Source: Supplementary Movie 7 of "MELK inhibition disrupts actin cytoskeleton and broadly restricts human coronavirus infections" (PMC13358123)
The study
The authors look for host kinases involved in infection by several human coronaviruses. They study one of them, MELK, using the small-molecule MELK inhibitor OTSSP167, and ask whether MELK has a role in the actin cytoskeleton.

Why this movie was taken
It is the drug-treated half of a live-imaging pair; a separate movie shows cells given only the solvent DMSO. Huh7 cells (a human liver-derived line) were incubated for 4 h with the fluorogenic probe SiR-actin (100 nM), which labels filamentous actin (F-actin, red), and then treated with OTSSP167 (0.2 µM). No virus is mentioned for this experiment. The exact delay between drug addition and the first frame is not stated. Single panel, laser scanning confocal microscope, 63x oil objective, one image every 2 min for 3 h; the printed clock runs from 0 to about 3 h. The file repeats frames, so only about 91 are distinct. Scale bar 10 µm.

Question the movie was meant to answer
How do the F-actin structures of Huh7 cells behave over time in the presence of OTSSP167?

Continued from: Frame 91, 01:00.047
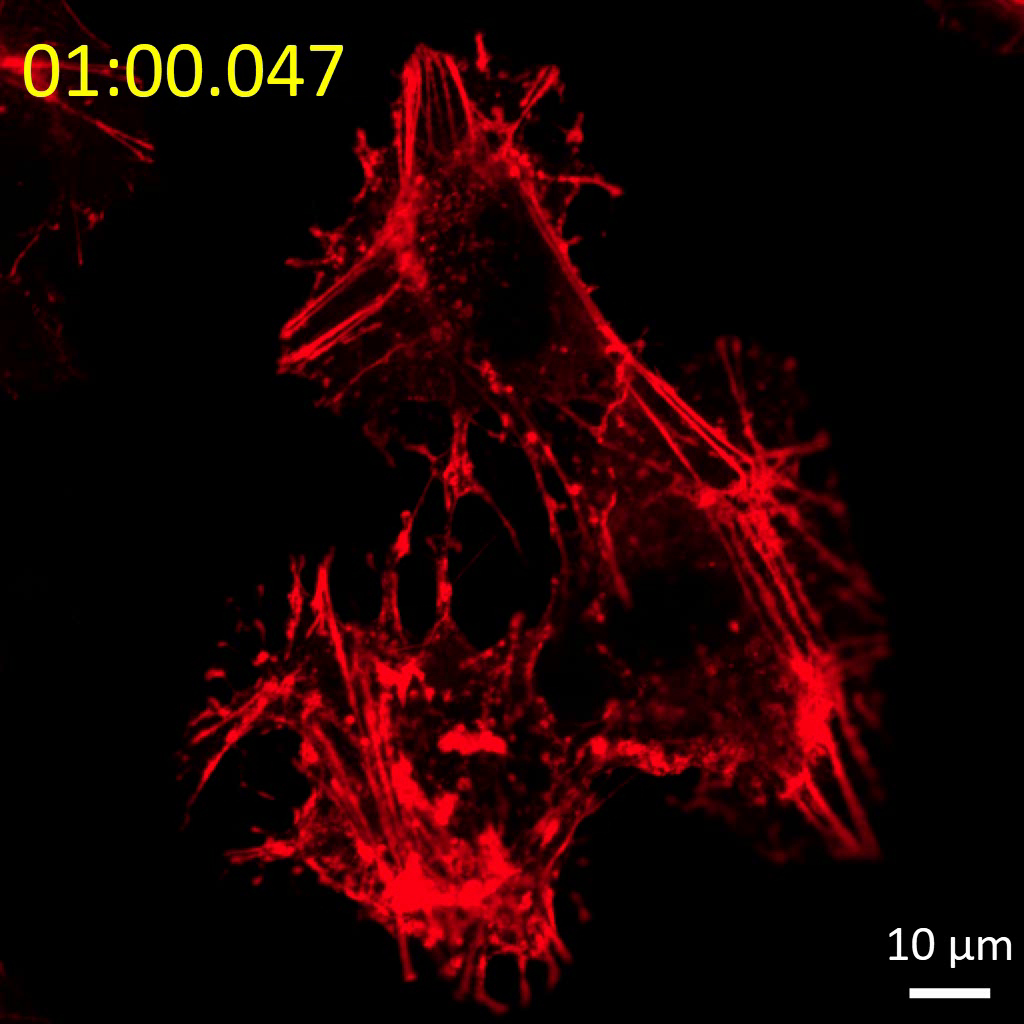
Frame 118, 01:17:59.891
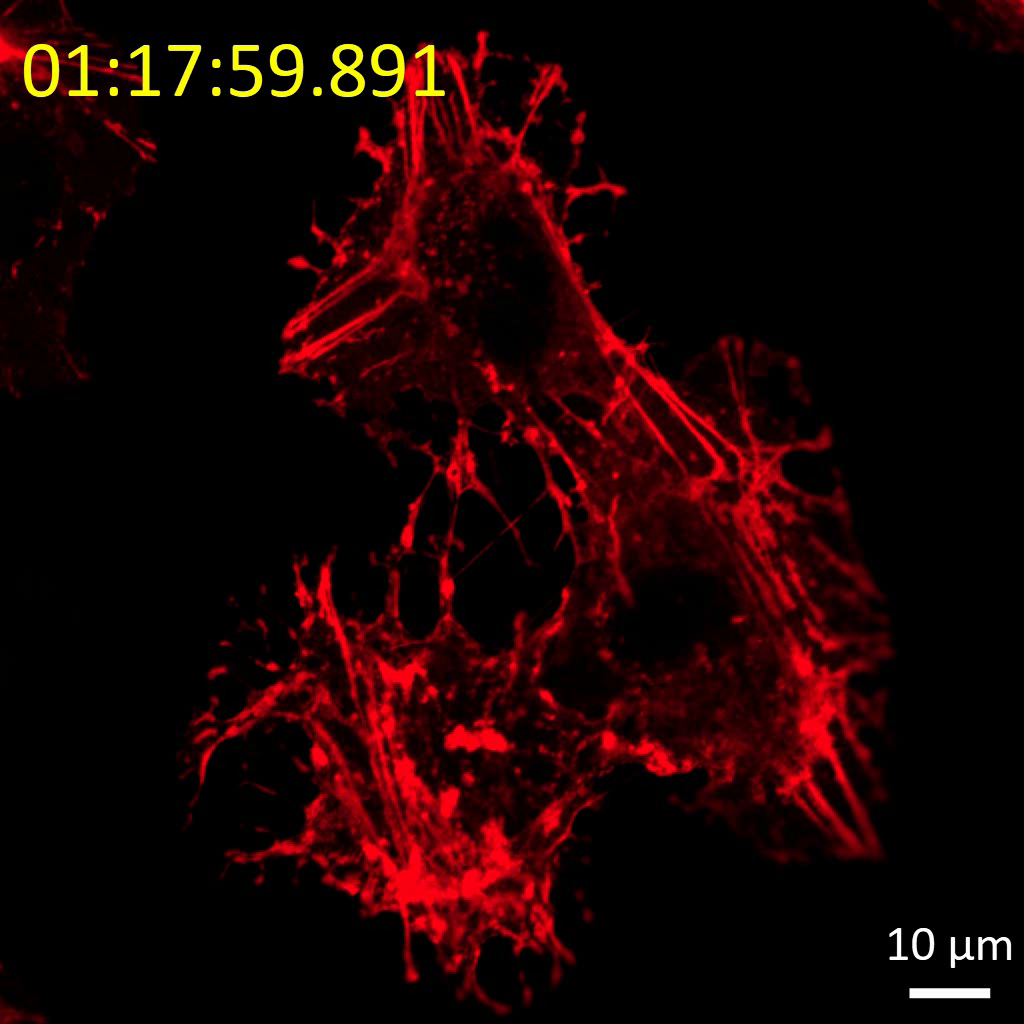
The cells are now losing mechanical continuity through their longest cables, supporting the earlier reading that tension is falling. At the insertion into the neighbour, the upper cell's cable ends slip back another 2-3 µm and gradually separate from the branched spike hub, which stays nearly fixed and leaves a gap spanned by thin strands. The neighbour's lower segment thins and its dense spot becomes looser, so this bundle probably no longer pulls hard enough to hold them. The cell at the field's margin also loses its long straight edge bundle, which thins and breaks into dots by about 1 h 12 min. Weaker myosin pull, crosslinker loss or filament disassembly would all fit.

Edge withdrawal continues slowly. Hollows deepen between the neighbour's outer spikes, and a new gap opens at its junction with the upper cell. The upper cell's corner bundles thin while their tips hold, so filament loss is probably outpacing adhesion release. In the third cell, bundles and dense mass fragment further, but the bright central bar largely persists, again suggesting slower turnover. Between cells, a very fine straight thread becomes clearer, probably a taut tether, although focus could contribute.

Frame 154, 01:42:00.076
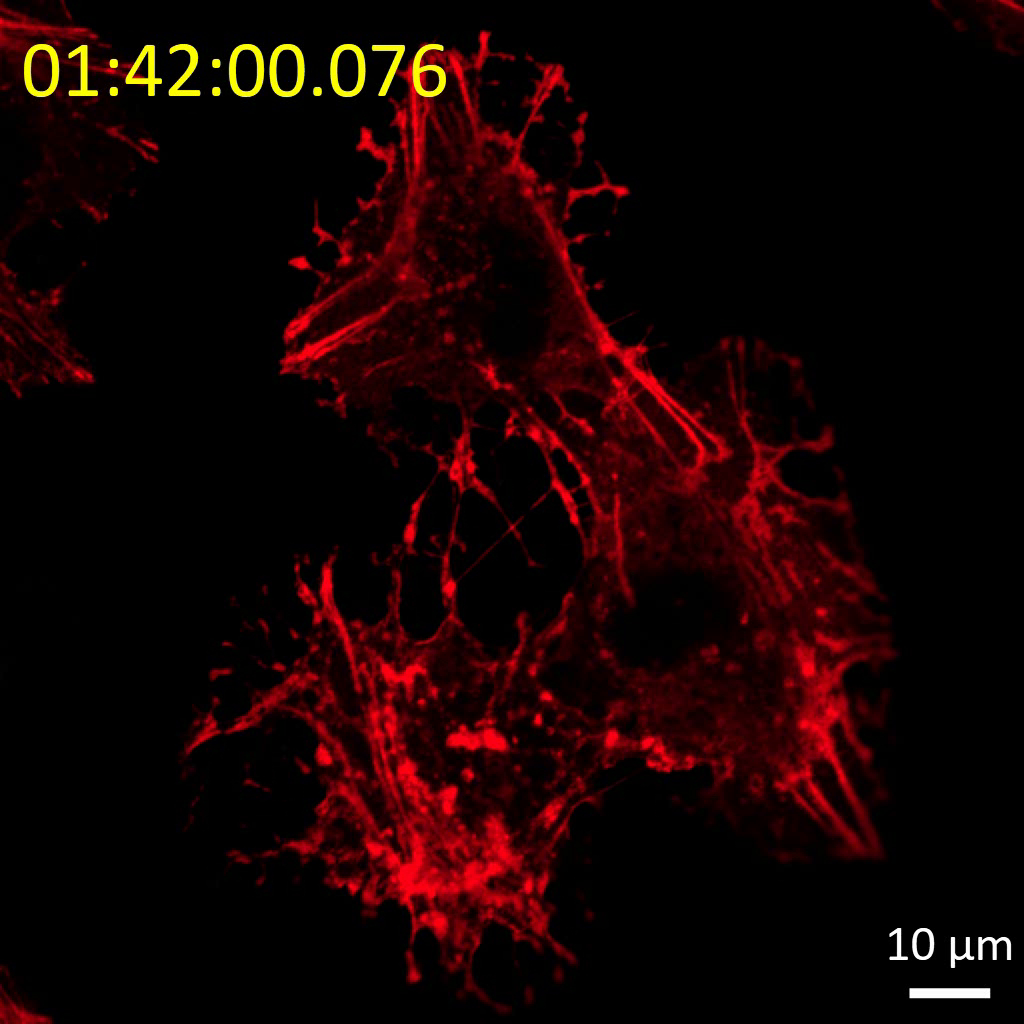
The neighbour is now dismantling its outer cable, and the system is relaxing more than contracting. Most of the long fibres between its spike hub and lower dense spot fade into short pieces, and that spot splits into looser strands, while the spike tips and lower corner stay put. With that pull gone, the upper cell's cable ends recoil about another 2 µm, ever more slowly, which suggests filament disassembly or crosslinker loss under low tension rather than a sudden rupture.

Retraction continues slowly: a rounded hollow opens beside the dense spot, and the neighbour's inner margin withdraws slightly, leaving fine cross-strands beside the beaded tether. The straight thread persists, probably still taut. The third cell's bundles thin and its flank loses strands, but the central bar remains.

F-actin loss is not universal. The cell at the field's margin gains straight bundles converging on a fixed tip, faint from about 1 h 24 min and distinct after 1 h 30 min, so it can probably still assemble or bundle filaments, although focus could contribute. Beside them, that cell's edge withdraws into a deep hollow.

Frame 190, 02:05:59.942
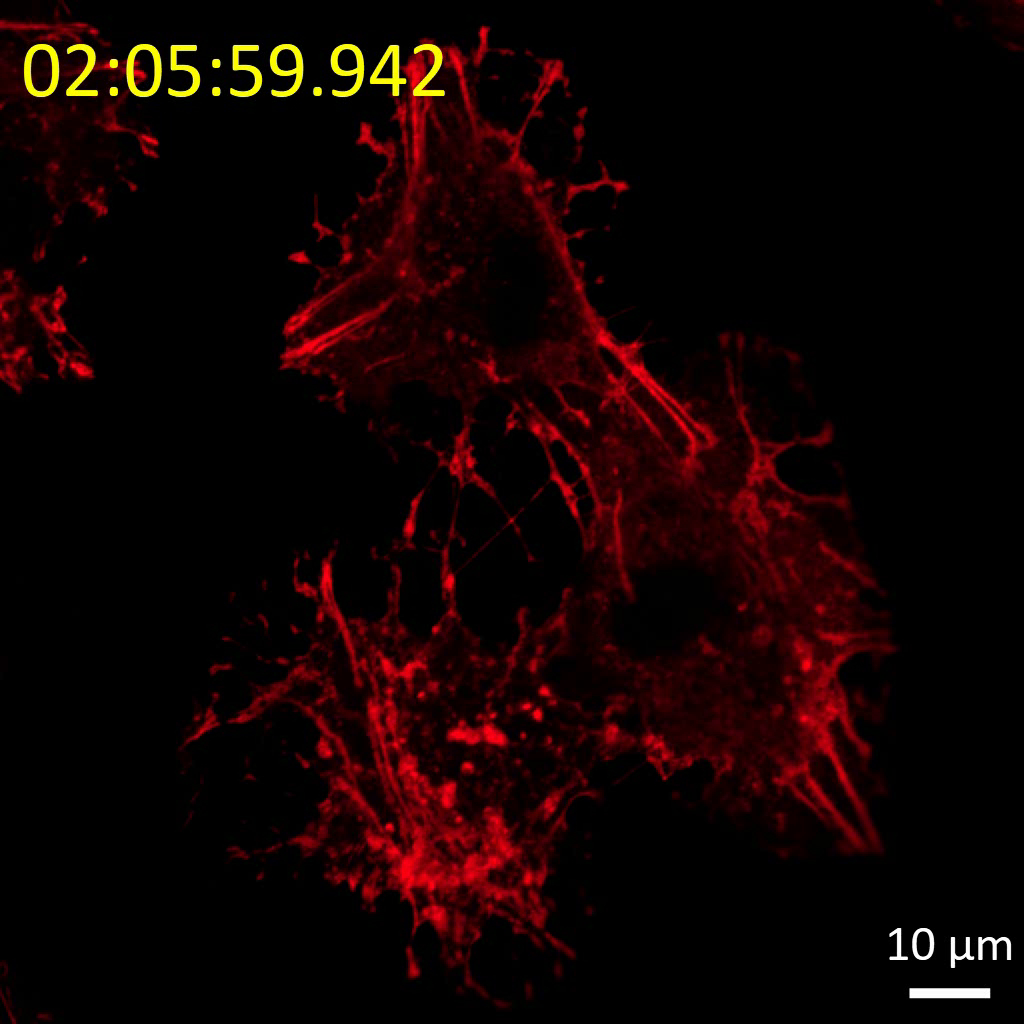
The cells have entered a slow phase of F-actin loss and edge withdrawal, with most remaining tips still anchored. The cell at the field's margin changes most. Its newly sharpened straight bundles break up after about 1 h 54 min into short, curled clumps near the old tips, so the gain noted earlier was transient. Severing or loss of crosslinking could release actin this way, with retraction gathering the fragments.

At the lower contact between the third cell and the neighbour, small hollows open around the beaded actin cluster, leaving an angular knot on thin strands. Beside it, the third cell's edge strand withdraws and ends in a hook, suggesting lost tension. The upper cell's cable ends recoil only just over 1 µm once a small shift of the whole field is discounted, and the neighbour's outer fibres keep thinning.

The neighbour's lower corner bundles, the central bar and the fine thread persist, so stability is local. The diffuse signal also dims, but bleaching or focus drift could contribute to that.

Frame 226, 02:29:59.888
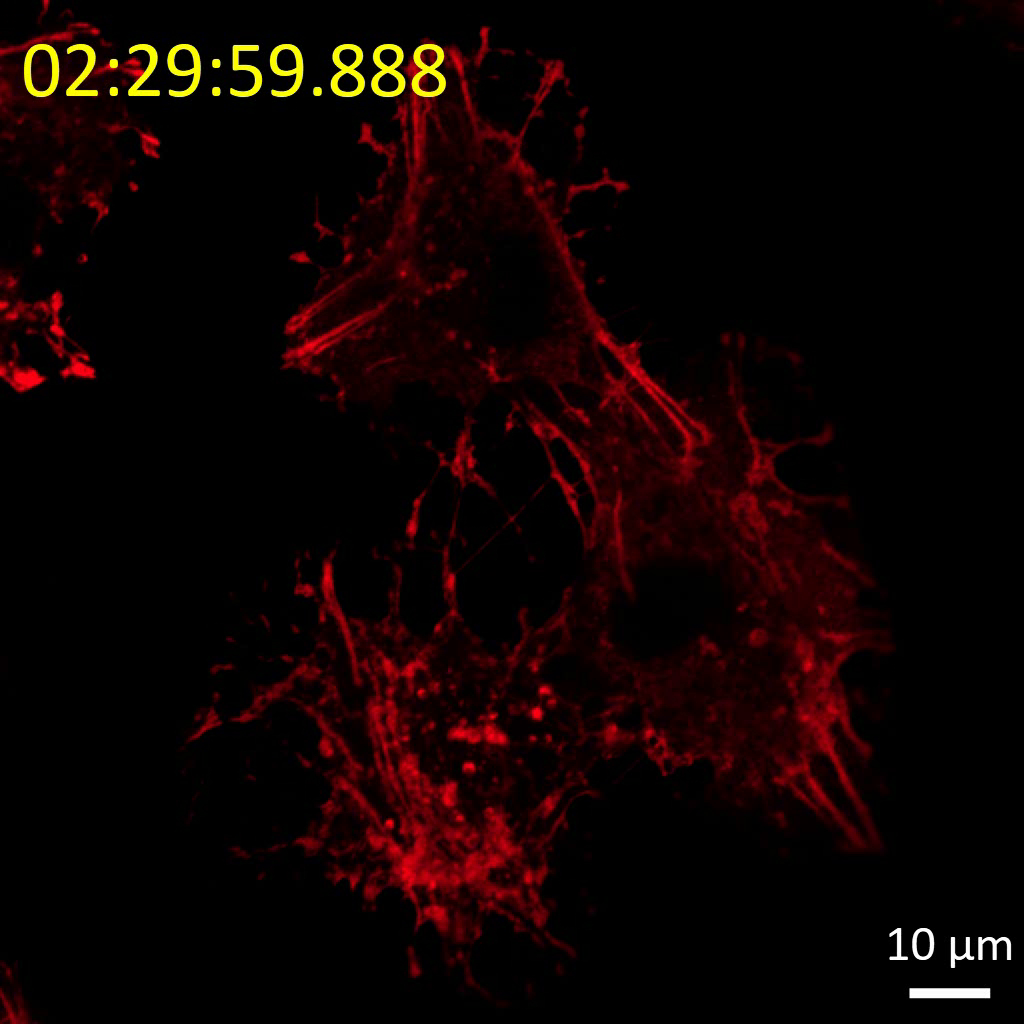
Most of the actin network in the three main cells has nearly stopped rearranging, while the cell at the field's margin keeps collapsing its F-actin into clumps. There, the curled fragments near the old tips draw together into an open ring by about 2 h 14 min. The ring gradually fills into a compact, bright mass, leaving a beaded strand beside it. Residual myosin pull on a disconnected network could gather actin this way, as could retraction folding the cortex onto itself, so brightness alone does not show new polymerisation. Farther along that margin, edge actin shrinks to isolated puncta, probably remnants at old attachments.

Elsewhere, the upper cell's cable ends recoil less than 1 µm, and its corner bundles, the tethers and the third cell's central bar hold their places. The third cell's bundles only thin slightly. This near-arrest suggests low tension and slow filament turnover. SiR-actin can stabilise filaments, but the companion DMSO cells carry the same probe and still remodel their stress fibres at this age, so the probe alone is an unlikely cause; OTSSP167 is a better candidate, though not proven by one field.

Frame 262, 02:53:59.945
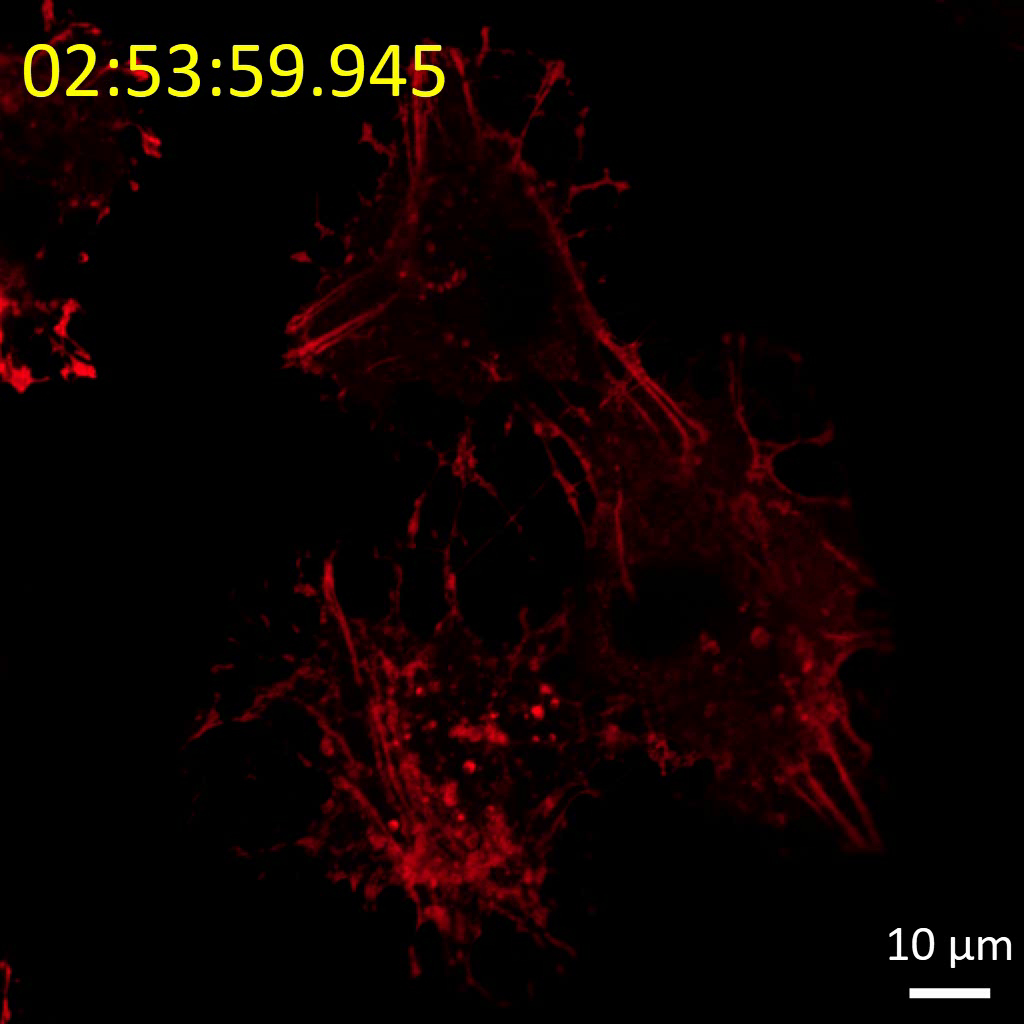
The three main cells have settled into near-arrest: most actin structures stay within about a micrometre of their earlier positions for 24 minutes. The upper cell's cable ends no longer recoil measurably, the corner bundles stay anchored, and the third cell's bundles and central bar keep their layout. Contractile pull and adhesion release are therefore probably both low. SiR-actin may help hold the filaments, but DMSO cells carrying the same probe keep remodelling for 3 h.

The remaining change is gradual dimming. The diffuse actin of the upper cell and neighbour, the finer strands below their junction and the thin thread all weaken, while the third cell's central puncta and the marginal cell's clump stay bright under the same illumination. Bleaching or focus drift can contribute, but that contrast fits some real loss of thin filaments, unless the bright bodies simply retain probe. DMSO cells do not dim, although they were imaged only about half as often. The cell at the field's margin still rearranges its clumped actin slightly, and a nearby edge remnant shrinks, so its collapse has slowed too. The comparison makes a drug effect plausible, but it rests on one field of each.

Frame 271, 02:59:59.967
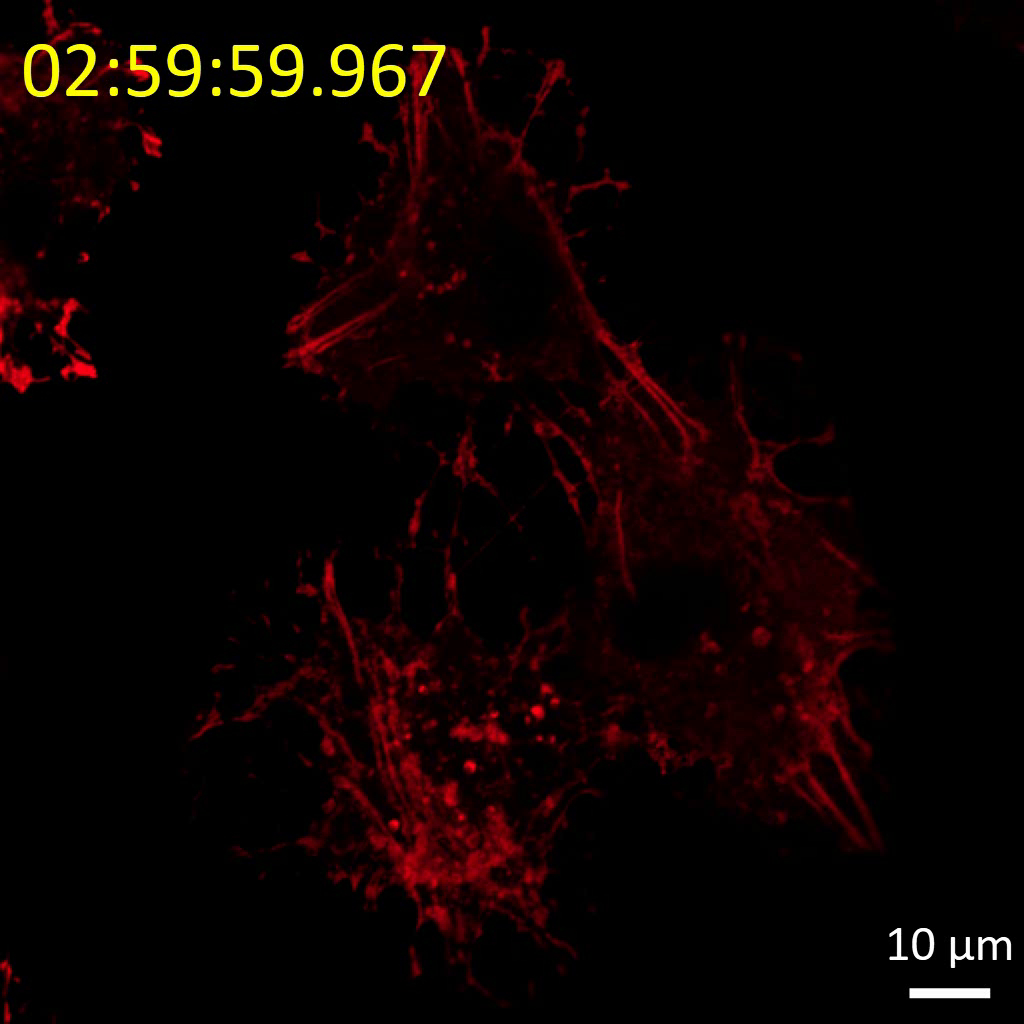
The cells end the recording still in near-arrest, with no new contraction, protrusion or release over these 6 minutes. The upper cell's corner bundles and cable ends, the neighbour's spikes and the third cell's bundles all hold their positions, and the marginal cell's clumped actin barely changes shape. Only the faintest links weaken, including a fine strand between the beaded hub and the thin thread, but signal this low could also fade through bleaching or focus drift.

Over the 3 hours, the cells first contracted and towed their bundles while the third cell extended an actin-rich margin, then lost cable tension from about 50 min, withdrew their margins from points that still held, and finally almost stopped remodelling. Falling myosin pull together with filament loss and little lasting new assembly would explain that sequence. The persistent tips suggest that many adhesions outlasted the bundles they once anchored. DMSO cells in the companion movie keep long stress fibres and go on rearranging them to 3 h, so an OTSSP167 effect is likely; whether MELK is the target cannot be judged from either movie.

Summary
F-actin gives Huh7 cells shape and tension: myosin II probably pulls on crosslinked bundles anchored at adhesions and junctions, while assembly and severing renew the filaments. SiR-actin reports these filaments but can also stabilise them. From the first minutes, one cell's outer cable contracted. Its lower half first flowed away from the lower tip, then turned back after about 12 min. By 48-50 min the cable had towed its neighbour's long cables about 16 µm, roughly 9 µm of it after 24 min. Meanwhile the third cell extended an actin-rich lobe and later drew its bundles toward that far margin, and diffuse actin filled the cell bodies. At about 50 min towing stalled in both cells. The cable ends then slipped back ever more slowly, by about 9 µm in all, as the outer cable came apart and margins hollowed between tips that held, leaving beaded spikes and tethers. After 1 h 54 min, the cell at the field's margin broke its bundles into clumps. From about 2 h 30 min, the three main cells were almost still and dimming.

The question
In OTSSP167, these cells first contract and bundle their F-actin, then lose long cables, retract between anchored tips and nearly stop remodelling. The 0 and 24:00 frames show bundling, 01:00 shows towed cables and hollowed margins, 02:05:59 shows cable separation and fragmentation, and 02:59:59 shows the near-arrest. The DMSO movie differs: its cells keep thick, long stress fibres, rearrange them throughout and hold their brightness after an early rise. Here brightness doubles by about 1 h, then falls below its starting level. This supports a drug effect, and makes SiR-actin alone an unlikely cause of the arrest. It rests on one field each, with the DMSO cells imaged about half as often, so bleaching and focus still limit claims about total F-actin. It does not show that MELK is the target: OTSSP167 also inhibits Aurora B, with half-maximal inhibition near 25 nM in vitro, below the 200 nM used here (PMC4833387). A known drug delay, more cells, and MELK depletion or an inhibitor-resistant mutant are needed.

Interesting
1. Peripheral tips stayed nearly fixed while their bundles thinned or disappeared. In other cells, mature adhesions persist when tension is cut by 75% (PMC3726642), so adhesions may outlast the cables here. I am confident of the persistence, but adhesions are unlabelled. Image paxillin and zyxin alongside a membrane marker, with traction force microscopy.

2. The outer cable shortened mainly in its lower segment after about 16 min, and towing stalled at about 50 min in two cells together. The released cable ends then recoiled about 9 µm over 2 h, half of it in roughly 35 min, whereas laser-cut stress fibres are typically followed for only 80 s (PMC4559901). Contractility may decline before the bundle separates. I am confident of the timing; the cause is a guess. Image tagged myosin light chain, stain its phosphorylated form over time, and cut cables by laser early and late.

3. Larger round bodies stand out late in the third cell and the neighbour. Similar bodies also accumulate late in DMSO cells, so they are probably not specific to the drug and may be endolysosomes retaining probe. My confidence in their identity is low. Compare LAMP1, phalloidin and LifeAct signals with and without OTSSP167 and SiR-actin.

